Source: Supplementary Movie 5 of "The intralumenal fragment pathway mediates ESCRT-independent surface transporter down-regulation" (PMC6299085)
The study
The authors use budding yeast (Saccharomyces cerevisiae) to ask how surface transporter proteins are handled after they are taken into the cell, and whether the ESCRT protein-sorting machinery is needed. They follow GFP-tagged transporters in live cells after toxins, heat stress or cycloheximide.

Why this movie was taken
It shows a live vps36∆ cell (lacking an ESCRT-II component) treated with 100 µM cycloheximide; a companion movie shows a wild-type cell under the same treatment. Hxt3-GFP is a tagged glucose (hexose) transporter; FM4-64 is a dye labelling vacuole membranes. Three panels show the same field: apparently, left to right, Hxt3-GFP (inverted grey, dark = bright signal), FM4-64 (inverted grey) and the merge (GFP green, FM4-64 red). HILO fluorescence microscopy, one optical section about 1 µm into the sample. Time-lapse videos in this study were recorded for 5 min at 30 °C; the frame interval is not stated, and no clock or scale bar is visible in the frames seen.

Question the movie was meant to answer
In a treated cell without VPS36, where is Hxt3-GFP relative to the vacuole membranes, and how do the two signals change over time, if at all?

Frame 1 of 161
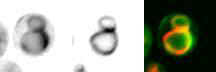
Yeast takes glucose up through hexose transporters such as Hxt3 in the plasma membrane. When a transporter is no longer wanted, the cell endocytoses it and sends it through endosomes to the vacuole for degradation. In the classical route, ESCRT complexes bud ubiquitinated cargo into vesicles inside the endosome, which then fuses with the vacuole. Without Vps36, ESCRT-II fails, and in other work cargo stalls in swollen endosomes beside the vacuole or ends up on the vacuole membrane (PMC9584418). Cycloheximide blocks new protein synthesis and promotes endocytosis of many transporters, so the test is whether Hxt3-GFP can still reach the lumen.

Here a small and a large vacuole are docked. FM4-64 outlines both and is strongest at their contact, as expected where two membranes lie together, though an endosome lodged there could add signal. Little Hxt3-GFP remains at the cell surface. It is concentrated along one flank of the large vacuole and along the contact, with a moderate signal in both lumens. The flank pool seems to sit just outside the FM4-64 outline, but the small vacuole's GFP outline is offset the same way, so the two channels are slightly out of register. The pool therefore probably lies on the vacuole membrane, although an endosome pressed against it is not excluded. The lumenal signal suggests that some GFP was delivered earlier, although out-of-focus membrane could contribute.

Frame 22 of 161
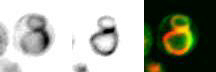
The two vacuoles stay docked without fusing, and Hxt3-GFP keeps its uneven distribution: concentrated along one flank of the large vacuole and continuing along most of the contact, sparse at the contact's far end and on the opposite flank, where FM4-64 dominates. A freely diffusing membrane protein would be expected to spread around the vacuole, so the transporter is probably held in a membrane domain, or in an endosome firmly attached there.

The contact remains rich in both markers. In other work, fusion around the rim of such a contact can release the enclosed membrane into the lumen as a fragment, offering transporters an entry route without ESCRT (PMC9584418). Two layers of membrane lie in the contact, so a strong Hxt3-GFP signal there shows that the transporter is present in membrane that could be internalised, not that it has been sorted there. No such fragment is visible yet, and the lumenal Hxt3-GFP signal shows no clear rise, so no new delivery is evident.

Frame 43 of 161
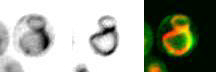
The vacuoles remain docked and unfused, but the large one loses its roundness. Its membrane beside the contact straightens into a sloping face ending in a sharper shoulder, and the FM4-64-rich contact tilts and looks slimmer. A vacuole this easily bent has some slack membrane; the small vacuole may be shifting against it, although rotation through the optical section could look similar.

The main Hxt3-GFP pool stays on the same flank, which supports anchoring or confinement. On the opposite lower side of the large vacuole, a faint Hxt3-GFP patch comes and goes, then sharpens into a small spot by the end of the interval. It sits at the FM4-64 outline, where the dye is relatively weak, so it could be a small membrane domain or an endosome attached to the vacuole. It has not entered the lumen. Lumenal Hxt3-GFP shows no sustained rise and no membrane fragment is released, so these frames do not yet show delivery without ESCRT-II.

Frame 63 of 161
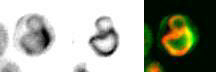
The docked vacuoles remain separate, but their contact changes shape. It stays a fairly straight, FM4-64-rich band for most of the interval, then bows into the large vacuole near the end, leaving it kidney-shaped as the small vacuole becomes rounder. The small vacuole is probably the stiffer partner, pressing into slack membrane on the larger one. This strengthens the earlier idea of a deformable large vacuole, although a change in tilt could contribute.

FM4-64 at the contact becomes weaker and more diffuse, staying strongest toward the Hxt3-rich end. Membrane may have redistributed, or the contact may now lie obliquely in the optical section. It is not evidence of fusion, because a boundary still separates the lumens and no fragment appears inside either.

Hxt3-GFP keeps its main pool on the same flank. The small lower spot persists at the rim, then blurs into the background without a visible move inward, so lumenal delivery is still not shown.

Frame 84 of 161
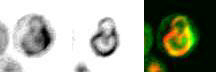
The contact between the docked vacuoles now pushes deeper into the large vacuole, as a tongue of boundary membrane rather than the broad bow seen before. FM4-64 gathers at the two edges of the contact while its centre fades to a diffuse signal. This signal first points into the large lumen, partly withdraws, then returns as a blurred patch still joined to the contact. Such inward bulging could precede release of a membrane fragment by fusion at the rim, but a slack, tilted contact crossing the optical section would look similar. No detached fragment is visible, and the fading centre alone does not show that the lumens have joined.

Hxt3-GFP keeps its main flank pool, and by the end a darker zone extends from it into the area of the large vacuole near the FM4-64 patch. This may be transporter on the bulging membrane, but it is too brief to call delivery. The lower Hxt3-GFP patch is again visible at the rim, so its earlier blurring was not a lasting loss.

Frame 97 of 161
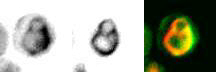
The vacuoles still have not visibly fused. The FM4-64-marked tongue loses definition early in the interval, leaving diffuse dye signal across the large vacuole and a faint boundary with the small one. A weak streak comes and goes in the large lumen, but by the end that lumen is clear and a distinct boundary separates the vacuoles again. No detached fragment persists, so the tongue was more likely a reversible fold or tilt of slack contact membrane than a completed release, although a fragment could have left the optical section. The waist opposite the Hxt3-rich flank becomes shallower, giving the pair a pear shape, as expected if the vacuoles are pressed more closely together.

Late on, the Hxt3-GFP flank pool broadens inward over the large vacuole, while the lower rim patch persists. FM4-64 along that flank also looks thicker, so the Hxt3-rich membrane has probably tilted or folded into view. The rest of the lumen does not gain GFP, so delivery remains unproven.

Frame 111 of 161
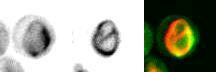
The docked vacuoles remain unfused, but their contact folds again and then straightens. FM4-64 first dips from the contact into the large lumen as a wedge, briefly dividing that lumen into two lobes. In the next image it is a clear oblique band across the pair. The waist disappears at the same time, leaving an egg-shaped outline with a boundary across it. This second reversal favours slack membrane that flexes or rotates over fragment release. A wide contact with no waist is also what closer docking would give, although diffuse FM4-64 beside the band on the Hxt3-poor flank suggests that tilted membrane is in view too.

The Hxt3-GFP flank pool narrows back towards the rim, supporting tilt or folding as the cause of its earlier inward spread. Hxt3-GFP also lies on the part of the straightened band next to this flank and fades out toward the opposite end, so the transporter occupies only part of the boundary membrane. FM4-64 thickens into a crescent at the pole opposite the contact, and the lower Hxt3-GFP patch now sits within it, as extra membrane gathered or tilted into view there would produce. Lumenal GFP shows no sustained rise, leaving new delivery undemonstrated.

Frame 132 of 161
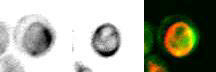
The vacuole pair rounds up from an egg shape to nearly a circle while its internal boundary loses continuity. FM4-64 first marks a complete oblique band, which then breaks down from the Hxt3-poor side. A short arm stays attached at the Hxt3-rich flank, lengthens once more, and by the end has blurred into diffuse signal across the large vacuole, with only the small vacuole's lumen still clear. A free-ended boundary and a rounder outline are what fusion starting at one edge of the contact would produce. The pair shortens by about 7% and widens by about 7% without losing profile area, as expected of two vacuoles merging or flattening together, rather than of the small one simply swinging out of the section. Tilting of the slack contact membrane could still explain the fading of the band: diffuse dye lies where it disappeared, and this boundary has faded and returned before. Fusion is therefore plausible but not established, and no detached fragment is seen.

Hxt3-GFP keeps its flank pool and still marks the arm's base at that flank. The pool again shades inward at the end, as it did during the earlier fading, while the lower patch weakens but persists. The opposite half of the interior gains little GFP, so delivery remains unproven.

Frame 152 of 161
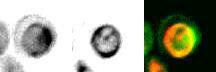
The membrane between the vacuoles now changes from a partition into what looks like a fragment inside one round vacuole. FM4-64 no longer closes off the small lumen steadily; around frame 142, in a single image, it shows almost one continuous lumen. In the next image a strong arm crosses most of the interior from the Hxt3-rich flank, and in the one after that it is replaced by a compact FM4-64 spot deep in the lumen, with clear lumen along its Hxt3-poor side. By the end this is a short patch beneath the reappearing small lumen, perhaps still linked to the flank by faint signal. This is the best candidate so far for contact membrane being freed into the lumen after rim fusion. The spot is not clearly detached, however, and a slack fold seen edge-on would look similar.

Hxt3-GFP stays on the flank, but part of it now goes with the internal membrane. When the arm is sharp, the flank pool extends into its base and the area beneath clears; when the spot and patch form, a weak shoulder of Hxt3-GFP reaches inward and overlaps them once the small offset between channels is allowed for. The interior on this side is also modestly brighter than earlier. So Hxt3 is probably carried on the internalising membrane, although signal from the much brighter flank pool contributes. The lower rim patch remains.

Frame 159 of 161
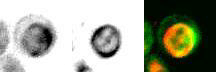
The FM4-64-marked internal membrane moves further from the small vacuole's side toward the middle of the vacuole profile, changing from a short oblique patch to an elongated one, then to a broader, weaker one. The boundary that enclosed the small lumen loses definition, and by the end clear lumen runs past the patch on its Hxt3-poor side. A membrane fragment freed by fusion at the contact rim would drift and turn like this, and the profile holding it is nearly round. Faint signal still links the patch toward the Hxt3-rich flank, however, so a flexible fold attached there remains possible, and this boundary has returned before.

Most Hxt3-GFP stays along the flank, with the lower rim patch persisting. A shoulder of it reaches the internal patch and, allowing for the offset between channels, stays with the patch as it shifts toward the middle. The Hxt3-poor half of the lumen does not brighten further. So near the movie's end, without Vps36, the likeliest reading is that the vacuoles have fused and the internalised boundary membrane carries a minor share of the transporter, an entry route that does not need ESCRT-II. The release of the fragment and the amount of Hxt3 delivered with it are not resolved.

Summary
Yeast retires glucose transporters such as Hxt3 by endocytosis and delivery to the vacuole lumen, normally through ESCRT sorting into vesicles inside endosomes. Vacuole fusion offers another possible route: in other work, fusion around the rim of a contact releases the enclosed membrane into the lumen as a fragment, and other surface proteins use this route in cells lacking ESCRT genes (PMC9584418).

In this vps36∆ cell, two vacuoles begin docked (frame 1), with FM4-64 concentrated at their contact and Hxt3-GFP along one flank and most of the contact. The contact tilts by frame 43, bows into the large vacuole by frame 63, and repeatedly folds, fades and returns between frames 84 and 111. The outline changes from a figure of eight to a pear (frame 97), an egg with a band across it (frame 111), then a near-circle (frame 132). By frames 149 to 159, an internal membrane patch lies within one round profile. Late fusion is the likeliest reading; a fold still attached at the flank is not excluded. The file holds 47 distinct images, each repeated for three or four frames, so if it spans the usual 5 minutes they are about 6.5 seconds apart, and changes faster than this are not followed.

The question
Mostly answered. Hxt3-GFP lies mainly on one flank of the vacuole membrane throughout, with a weaker patch at the lower rim. Its apparent position just outside FM4-64 is largely a small offset between channels. It is also in the contact, strongest toward the flank (frames 1, 22 and 111), so the membrane available for internalisation contains transporter without Vps36.

FM4-64 changes more: the contact band breaks down (frame 132), becomes an arm, and then an internal patch (frames 145 to 159). Once the offset is allowed for, a weak shoulder of Hxt3-GFP overlaps this patch and moves with it, and the flank-side interior becomes modestly brighter from frame 132. This fits a fragment carrying some Hxt3 into the lumen without ESCRT-II. Most Hxt3 stays at the rim, complete detachment is not resolved, and the opposite half of the lumen rises little. By contrast, in the companion wild-type cell treated with cycloheximide, a contact strongly marked by Hxt3-GFP becomes obvious bright bodies inside the vacuole.

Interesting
First, the Hxt3-GFP pool stays on one flank although membrane proteins usually diffuse. It could be a confined membrane domain, or a stalled endosome attached to the vacuole. I am confident that it persists, but not of its identity. Photobleaching part of it, with an endosomal marker such as Vps10, would separate these.

Second, the contact folds and recovers several times before the outline rounds up. Slack membrane may flex before fusion, or the vacuoles may rotate through the section. Late rounding without loss of profile area favours merging over rotation alone. My confidence is moderate for fusion and low for the cause of the earlier folding. Fast volumetric imaging with a lumenal dye in one vacuole would show when the contents mix.

Third, only part of the contact carries Hxt3-GFP, so the fragment may take in just a share of it. GFP is also already in the lumen at frame 1, which could reflect earlier delivery by the same route, or out-of-focus membrane. My confidence is low. Confocal stacks and blots for cleaved GFP, comparing vps36∆ with and without a block in vacuole fusion (for example, vam3∆), could test it, though vam3∆ also impairs other delivery to the vacuole.

